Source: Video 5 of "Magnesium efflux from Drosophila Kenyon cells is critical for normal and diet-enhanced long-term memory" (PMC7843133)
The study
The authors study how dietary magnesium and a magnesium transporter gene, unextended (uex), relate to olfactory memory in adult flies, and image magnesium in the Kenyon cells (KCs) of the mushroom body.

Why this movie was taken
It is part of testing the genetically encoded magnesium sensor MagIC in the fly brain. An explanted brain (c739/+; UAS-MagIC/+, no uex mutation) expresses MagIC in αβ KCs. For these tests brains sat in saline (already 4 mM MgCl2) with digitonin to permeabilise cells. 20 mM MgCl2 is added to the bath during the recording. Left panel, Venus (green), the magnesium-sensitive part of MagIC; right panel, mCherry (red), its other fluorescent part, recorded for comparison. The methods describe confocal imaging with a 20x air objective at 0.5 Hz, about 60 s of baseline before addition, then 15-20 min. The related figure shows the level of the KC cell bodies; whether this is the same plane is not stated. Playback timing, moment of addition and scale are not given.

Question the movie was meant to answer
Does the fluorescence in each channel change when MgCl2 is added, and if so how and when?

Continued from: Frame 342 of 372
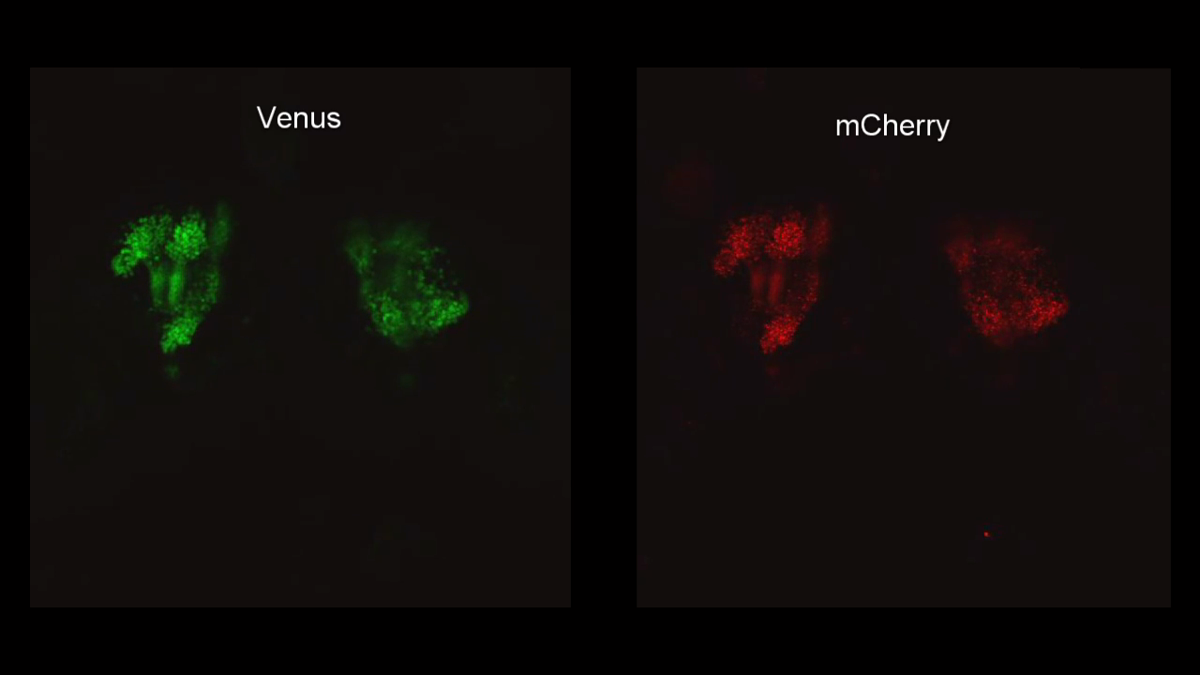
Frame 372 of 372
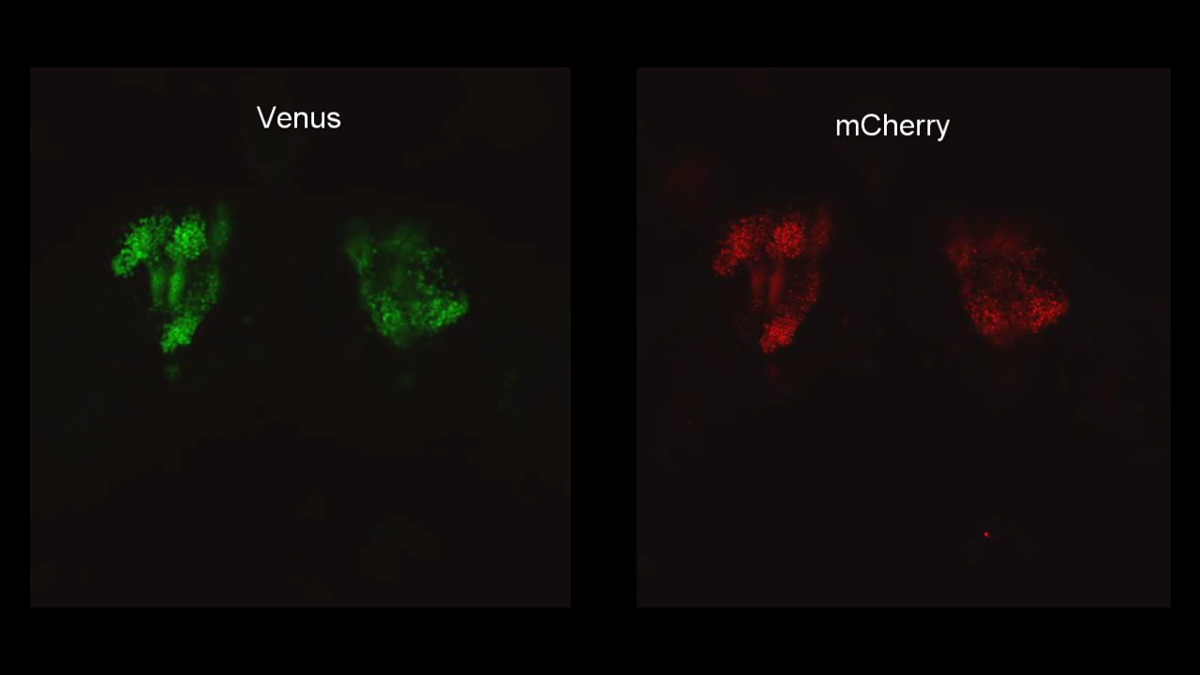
The αβ Kenyon cells end the recording with Mg2+ signals on a plateau in every group, including the late soma group at the far end of the bundles, where Venus has stopped rising. Venus and mCherry now fade together by about 1-5%, so their ratio holds. Shared fading points to bleaching, leakage or slight focus drift and not to Mg2+ recovery, so cytosolic Mg2+ is probably still set by the bath through leaky membranes, unless sensor saturation hides a change.

Over the whole movie, added MgCl2 was followed by a delayed, gradual and lasting Venus rise that reached different cell groups minutes apart, with no matching rise in mCherry. From the low point after addition, Venus relative to mCherry roughly doubles in the bundles, the somata and the opposite mushroom body. The opposite cluster looks dimmer at the end, but its cells have made nearly the same relative change. That is how a working Mg2+ sensor should behave, with entry into the cells probably setting the pace. It does not test uex or normal Mg2+ handling, and pH or chloride effects on Venus remain uncontrolled here.

One caution on my times: at 2 s per frame the movie lasts about 12 min, shorter than the 15-20 min in the methods, so it is either cut or sampled differently.

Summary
Αβ Kenyon cells normally hold free Mg2+ near a millimolar through transport, buffering and ATP binding. Digitonin should weaken that control by opening the plasma membrane, so bath Mg2+ can reach MagIC, whose Venus brightens on binding while mCherry serves as reference. Times here assume 2 s per frame.

During the first minute the somata and neurite-like bundles shift through focus in both channels, without a clear Mg2+ response. The addition label appears at frame 32 (about 1 min). By frame 61 (2 min) Venus has dimmed slightly in most groups, and only the bundles of one mushroom body are turning up. Venus then rises group by group. The bundles lead and reach half of their rise in Venus relative to mCherry by about frame 111 (3.7 min). The adjoining somata follow at frames 140-150 (about 5 min), the opposite lower somata at 180-200 (6-7 min), and the soma group at the far end of the bundles only at about 248 (8 min). The early groups level between about frames 200 and 260, the last near frame 350. Uneven entry through tissue and incompletely opened membranes probably sets this pace; near-equilibrium with the bath or sensor saturation probably ends it.

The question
Yes for Venus: it rises in the Kenyon cells after MgCl2, with a delay, then gradually, and does not reverse. From its low point it roughly doubles in the bundles and somata of one side, and rises about 1.4-2-fold on the other. mCherry shows no matching rise: from frame 61 to 200 it stays level or rises by up to about 15-20% in the leading bundles and nearby somata, falls in parts of the opposite cluster, and later fades slowly almost everywhere. Venus relative to mCherry about doubles in every group on both sides. Frames 61 and 200 show the early groups; frames 247 and 342 show the late one.

The movie answers the direction and approximate course clearly, but the timing and size only partly. Early tissue movement obscures the onset, the frame interval is assumed, and display brightness gives no Mg2+ concentration. The companion movie, in which EDTA strongly lowers Venus in another brain over minutes and mCherry more weakly, supports a Mg2+ response, although EDTA also binds Ca2+. In the forskolin movie mCherry fades without added Mg2+, so slow mCherry fading need not be a Mg2+ effect. Without a vehicle, osmotic or pH control in this movie, Mg2+ binding is the likely cause rather than a proven one. It does not test uex.

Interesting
1. Neighbouring Kenyon cell groups respond minutes apart but make a similar relative change. The far-end somata gain nearly 40% in Venus between frames 247 and 342, with steady mCherry, while the bundles beside them have already levelled. Uneven digitonin access is likelier than different Mg2+ handling (moderate confidence), because Mg2+ itself diffuses that far in seconds. Test with a membrane-impermeant dye in the bath, z-stacks, and longer digitonin before the addition.

2. The bundles respond first, and late in the movie their Venus and mCherry dim together, so their ratio holds. Thin neurites might equilibrate faster, then lose sensor or bleach (low confidence; focus drift could mimic the dimming). Test with ratio traces in volumes, with Mg2+ chelated afterwards.

3. Venus dims and becomes grainier before it rises, and in most groups it loses about 3-11% relative to mCherry between frames 27 and 61. In the bundles this relative fall starts before the addition, so MgCl2 cannot be its only cause. Refocusing, Venus bleaching, a small acidification, or release of soluble sensor, which digitonin causes in other cells (PMC12418099), could contribute (low confidence). Test by imaging volumes with digitonin alone, adding equal-osmolarity sucrose, and using a pH sensor.

